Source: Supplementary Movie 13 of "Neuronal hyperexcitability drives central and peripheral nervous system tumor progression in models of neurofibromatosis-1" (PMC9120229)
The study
The authors culture central and peripheral neurons from mice with different Nf1 mutations, record their electrical and calcium activity, and ask how the mutations and drugs acting on ion channels or RAS affect it, and how this relates to nervous system tumors.

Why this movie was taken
It is the 'before' recording for drug tests with tetrodotoxin (TTX, a sodium channel blocker) and lamotrigine (used here as an HCN channel agonist); no drug is present yet. The cells are a primary dorsal root ganglion (DRG) sensory neuron culture from young Nf1+/neo mice (one Nf1 copy inactivated), about 10 days in vitro. They are loaded with Fluo-8, a dye that is brighter when calcium rises, shown in greyscale. Single panel, ×10 objective, wide-field. Methods give 15 images per second and a 1 × 1 mm field at full size; whether this 300-frame file keeps that rate and field is not stated. No clock or scale bar. The paper does not identify individual cells in the frames.

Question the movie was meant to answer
What calcium activity, if any, do these cells show before drug treatment, and in which cells?

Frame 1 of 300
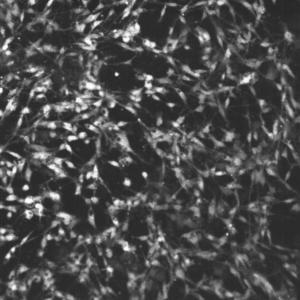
This is a mixed sensory ganglion culture, and Fluo-8 loads neurons and non-neuronal cells alike. Most of the labelled cells are slender and spindle-shaped, lined up end to end in strands, which suggests Schwann cells, probably following neurites, perhaps with some fibroblasts. Scattered compact, rounded cells, some isolated in cell-poor gaps, could be small sensory neurons, but rounded glia or dying cells would look similar. No marker separates them here.

In DRG neurons generally, sodium channels drive action potentials, and the depolarization opens voltage-gated calcium channels, so firing raises somatic calcium quickly and pumps clear it more slowly. HCN channels help set resting potential and excitability. Glia usually signal through slower release from internal stores. Losing one Nf1 copy reduces neurofibromin, a brake on RAS, and may alter excitability. This drug-free baseline asks whether cells fire spontaneously, before TTX and lamotrigine test which channels matter.

For now, the culture is dense and well loaded, with many cells retaining dye, as cells with intact membranes do. Brightness differs widely between cells, but a single-wavelength dye also reports loading and cell thickness, so a bright cell is not necessarily an active one. Activity must show as a change within the same cell over time.

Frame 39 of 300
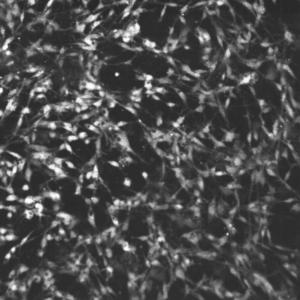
Most of the culture is at rest, but a few cells are already spontaneously active. The strongest is one small cell in the strand below the cell-poor gap that holds two isolated rounded cells. It stays near rest, then brightens within about four frames at the end while its neighbours hold steady. Just above it, an elongated cell gives a brief transient, up and down in about ten frames. A faint rounded cell beside the brightest compact cluster also reaches a peak as the interval ends.

Two faint, elongated cells repeat. One lies right beside a constantly bright spindle-shaped cell, the other a few cell lengths away along the network. Each transient lasts only several frames, and both cells brighten together at the first frames and again about 20 frames later. If the 15-per-second rate holds, that is a beat of roughly 1.4 seconds. Such brief, repeating rises fit spikes or short bursts in excitable cells better than slow store release, so these two are probably the best neuron candidates, although nothing here labels them.

The isolated rounded cells show no clear transient, and no wave crosses the culture. This is only about 2.5 seconds, too short to call the other cells silent.

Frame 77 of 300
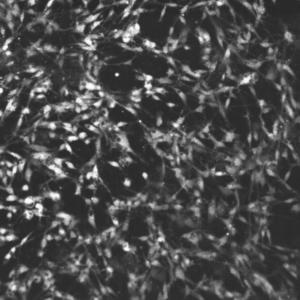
The small cell in the strand below the gap is clearing its calcium: it peaks just after the interval begins, loses half its rise within about 20 frames, and keeps roughly 30% of it at the end. Neighbouring cells hold steady, so the fall belongs to that cell. Calcium is probably being pumped out or taken up into stores and mitochondria.

At 15 images per second the half-fall takes about 1.4 seconds and a slow tail remains. That fits recovery after a burst of spikes in a neuron, but store release in glia can also decay this slowly, so kinetics do not settle cell type. The faint rounded cell beside the brightest compact cluster recovers faster, reaching baseline by about the middle of the interval.

The two faint, elongated cells keep repeating, but not in step here: one brightens twice and the other once, in between. Each can therefore probably be triggered on its own. A small cell next to the bright compact cluster also brightens late in the interval, over about ten frames.

The spindle-shaped majority and the isolated rounded cells stay steady. Activity is sparse across the field, though a few cells are repeatedly active.

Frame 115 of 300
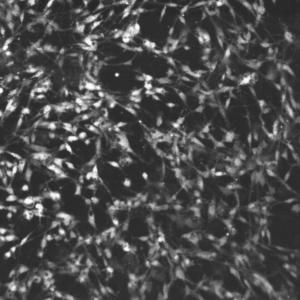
The culture as a whole stays near rest, but the two faint, elongated cells go on giving brief calcium transients, one at least twice and the other once, the latter falling between the former's. Continued repetition makes a single chance release unlikely and points to an excitable or oscillating cell. A small dim cell farther out in the same part of the network adds one transient, up and down in about 25 frames, and the small cell beside the bright compact cluster clears most of its rise.

The small cell in the strand below the gap does not fire strongly again. It finishes a long tail, with about a tenth of its rise left at the end, so calcium clearance outlasts the trigger by several seconds at 15 images per second.

One cell moves abruptly. At the end of a chain of bright cells near the culture's edge, the last cell body jerks toward its neighbour within about five frames and then creeps on. Its total signal hardly changes, so this is not a calcium transient. A trailing attachment has probably let go, releasing tension, as happens when cultured cells retract.

The isolated rounded cells remain steady, and no wave spreads.

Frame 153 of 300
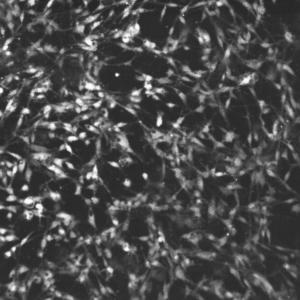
Two more cells raise their calcium strongly, so large transients are not confined to the first small cell in the strand. A small cell near the edge of the culture fires first: it rises in about five frames and has lost roughly 80% of its rise by the end. Then a short, elongated cell sitting alone between strands near the centre brightens over about ten frames and is close to its peak at the last frame, while its neighbours hold steady.

At 15 images per second the edge cell rises in about a third of a second and the central cell in a little over half. The slower build-up fits a train of spikes loading a neuron, or store release in a spindle-shaped glial cell, which the central cell's outline resembles. Spontaneous transients confined to one cell are also known from satellite glia, in zebrafish ganglia [PMC10564127], so they are no proof of a neuron.

The two faint, elongated cells continue their brief transients and now twice peak on the same frame. That could reflect coupling, a shared input, or chance over so few events. No spreading wave links the edge and central cells, and the first strand cell does not fire again.

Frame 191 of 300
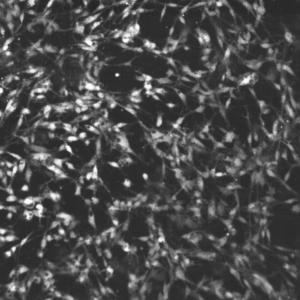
The short, elongated cell between strands near the centre of the culture is only partway through clearing its calcium. Its signal peaks at the start of the interval, stays high for about a second at 15 images per second, then declines smoothly. It still holds more than half of its rise at the end, and it has not levelled off, while its neighbours hold steady.

The fall is much slower than the rise, as expected when entry or release stops and membrane pumps, exchangers, stores and mitochondria remove the load. The absence of secondary peaks suggests that any firing stopped or became too sparse to resolve, though the top of the transient is clipped by display saturation and could hide brief detail. So long a decay makes a single action potential unlikely. A long burst in a neuron or store release in a glial cell would both fit. TTX would help only in part, because small DRG neurons also carry TTX-resistant sodium channels [PMC1892009].

The two faint, elongated cells keep up their brief transients, again peaking together once, and the faint rounded cell beside the bright compact cluster gives a small second rise. The isolated rounded cells show no clear transient, and no neighbour follows the central cell.

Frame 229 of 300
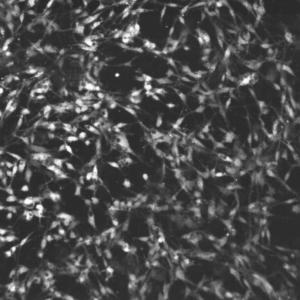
Another cell raises its calcium while the short, elongated cell between strands finishes most of its clearing, with about a fifth of its rise left at the end. The new responder is a slender cell in the network close to the two faint, repeating cells. It stays at rest until about the last 15 frames. Calcium then rises at one end and spreads along the cell within several frames, under half a second at 15 images per second, and is still high at the end. Nearby cells hold steady, including a constantly bright spindle-shaped cell, so the rise is local.

A spot-like cell or process close by brightens a few frames earlier and fades as the slender cell climbs. A relay is possible, but the two are not visibly joined and one coincidence proves little.

Some quiet cells fire again. The faint rounded cell beside the bright compact cluster gives a second clear transient, and so, more weakly, does the elongated cell above the strand responder. The two faint, elongated cells also continue. Repeats from the same cells point to an intrinsic or recurring trigger rather than damage, and the rounded responder makes firing in a small neuron a fair guess. The isolated rounded cells in the gaps show no transient.

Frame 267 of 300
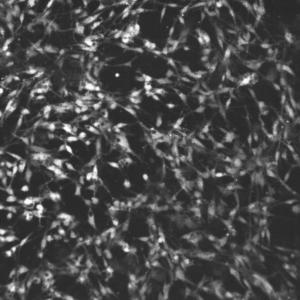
Calcium rises in another cell while the slender cell that was active at the end of the last interval clears more than half of its own load. The new responder is a small tapered cell in the dense network just above a group of constantly bright compact cells. It brightens in about six frames, under half a second at 15 images per second, with the signal reaching into a thin process at one end, and has lost little by the end. A fast onset followed by a plateau fits a spike train with continued entry or slow clearance, and store release in a glial cell remains possible.

Near the opposite margin of the culture, a weaker rise moves from place to place. A dim rounded spot brightens first, a thin process beside it about three frames later, and a slender cell beyond it some nine frames after that. If rate and field are as published, this covers roughly 150 µm in under a second, far slower than an action potential travels along an axon. A calcium wave along one cell or between touching cells is a likely reading. It is the one visible sign of spread so far.

The two faint, elongated cells keep pulsing, and the isolated rounded cells show no clear transient.

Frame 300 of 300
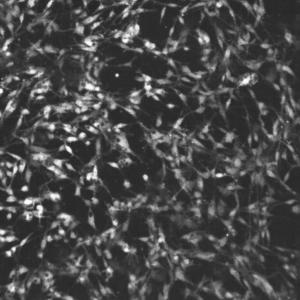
The small cell above the group of bright compact cells completes its calcium transient. It stays bright at first, has lost about half of its rise by some 20 frames into the interval, and is close to its resting level at the last frame. At 15 images per second its whole transient lasts about four seconds. Such a plateau and slow return make a single action potential unlikely. Prolonged firing, slow clearance or store release in a glial cell would each fit.

The two faint, elongated cells pulse together twice, within two frames of each other each time. Over the recording, nine of one cell's twelve transients fall within two frames of the other's, against three or four expected by chance, so they are probably coupled or share an input some of the time. The elongated cell above the strand responder gives another brief transient, and the dim rounded spot near the margin stays raised.

Most spindle-shaped cells and the isolated rounded cells remain steady. Baseline activity is therefore sparse, but it includes repeating, partly coordinated cells as well as single slow transients. It does not show which responders are neurons, or whether losing one Nf1 copy caused the activity. Loss in TTX would point to sodium-channel-driven firing. Persistence would not exclude neurons, because small DRG neurons also carry TTX-resistant sodium channels [PMC1892009].

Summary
In sensory neurons generally, firing opens voltage-gated calcium channels and pumps then clear the calcium, while glia more often release it from stores. Here most cells hold steady Fluo-8 signal in a dense, spindle-rich, probably Schwann-like network. About a dozen scattered cells depart from rest, in two styles. Five give one strong, slow transient: a strand cell (rise at frame 37, near baseline by about 119), an edge cell (121, mostly cleared by 153), a short central cell (141, near baseline by about 263), a slender cell (215, mostly cleared by 300) and a small tapered cell (240, near baseline at 300). Others repeat. Two faint, elongated cells pulse briefly throughout, about every 1.3 and 1.8 seconds at 15 images per second, and a faint rounded cell peaks at 39 and again at 209. No wave crosses the culture, but one weak rise passes along processes near a margin between 247 and 262. The strong responders' recovery shows working calcium clearance.

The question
The movie answers this partly. Before drug, activity is sparse but present, as single slow transients lasting from about two to over eight seconds and brief repeating ones lasting under a second. The central cell is the clearest single event: dim at frame 77, bright at 153, dimmer at 229. The isolated rounded cells in the gaps show no clear transient. Cell type is not settled without a marker. The brief repeating cells are the best neuron candidates. Satellite glia, studied in zebrafish ganglia, also show isolated spontaneous transients [PMC10564127], so the slow events could be glial. The movie alone cannot test sodium or HCN channels, or any effect of Nf1 loss. In the study's TTX recording, apparently another field, slow transients still occur and no regularly pulsing cells like these were found. One field cannot establish a drug effect, and TTX-resistant sodium channels in small DRG neurons [PMC1892009] leave neuronal firing possible there.

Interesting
The two pulsing cells are partly in step: nine of one cell's twelve transients fall within two frames of the other's, against three or four by chance. They may share an input or be coupled. Confidence in the pulsing is high, in the coordination moderate, in its cause low. Paired recording, or blocking gap junctions and then synapses, would test it.

Large, faint, rounded profiles lie among the strands. One near the upper right margin brightens slowly after about frame 50 and fades after about 140. It could be a large sensory neuron body out of focus, with slow calcium or a small focus change. Confidence is low. Refocusing and staining the same field for βIII-tubulin would test it.

The two rounded cells in the lower gap shift slightly even after field drift is removed, and one dims by about 30%, against about 6% for bright cells overall. They may be loosely attached or unhealthy, which would weaken their use as quiet neurons. Confidence is low to moderate. A viability dye and a final high-potassium challenge would test this.

A chain-end cell jerks toward its neighbour near frame 97 without a calcium rise, probably by losing an attachment. Confidence in the movement is high, in the cause low. Faster imaging with an adhesion marker would test it.

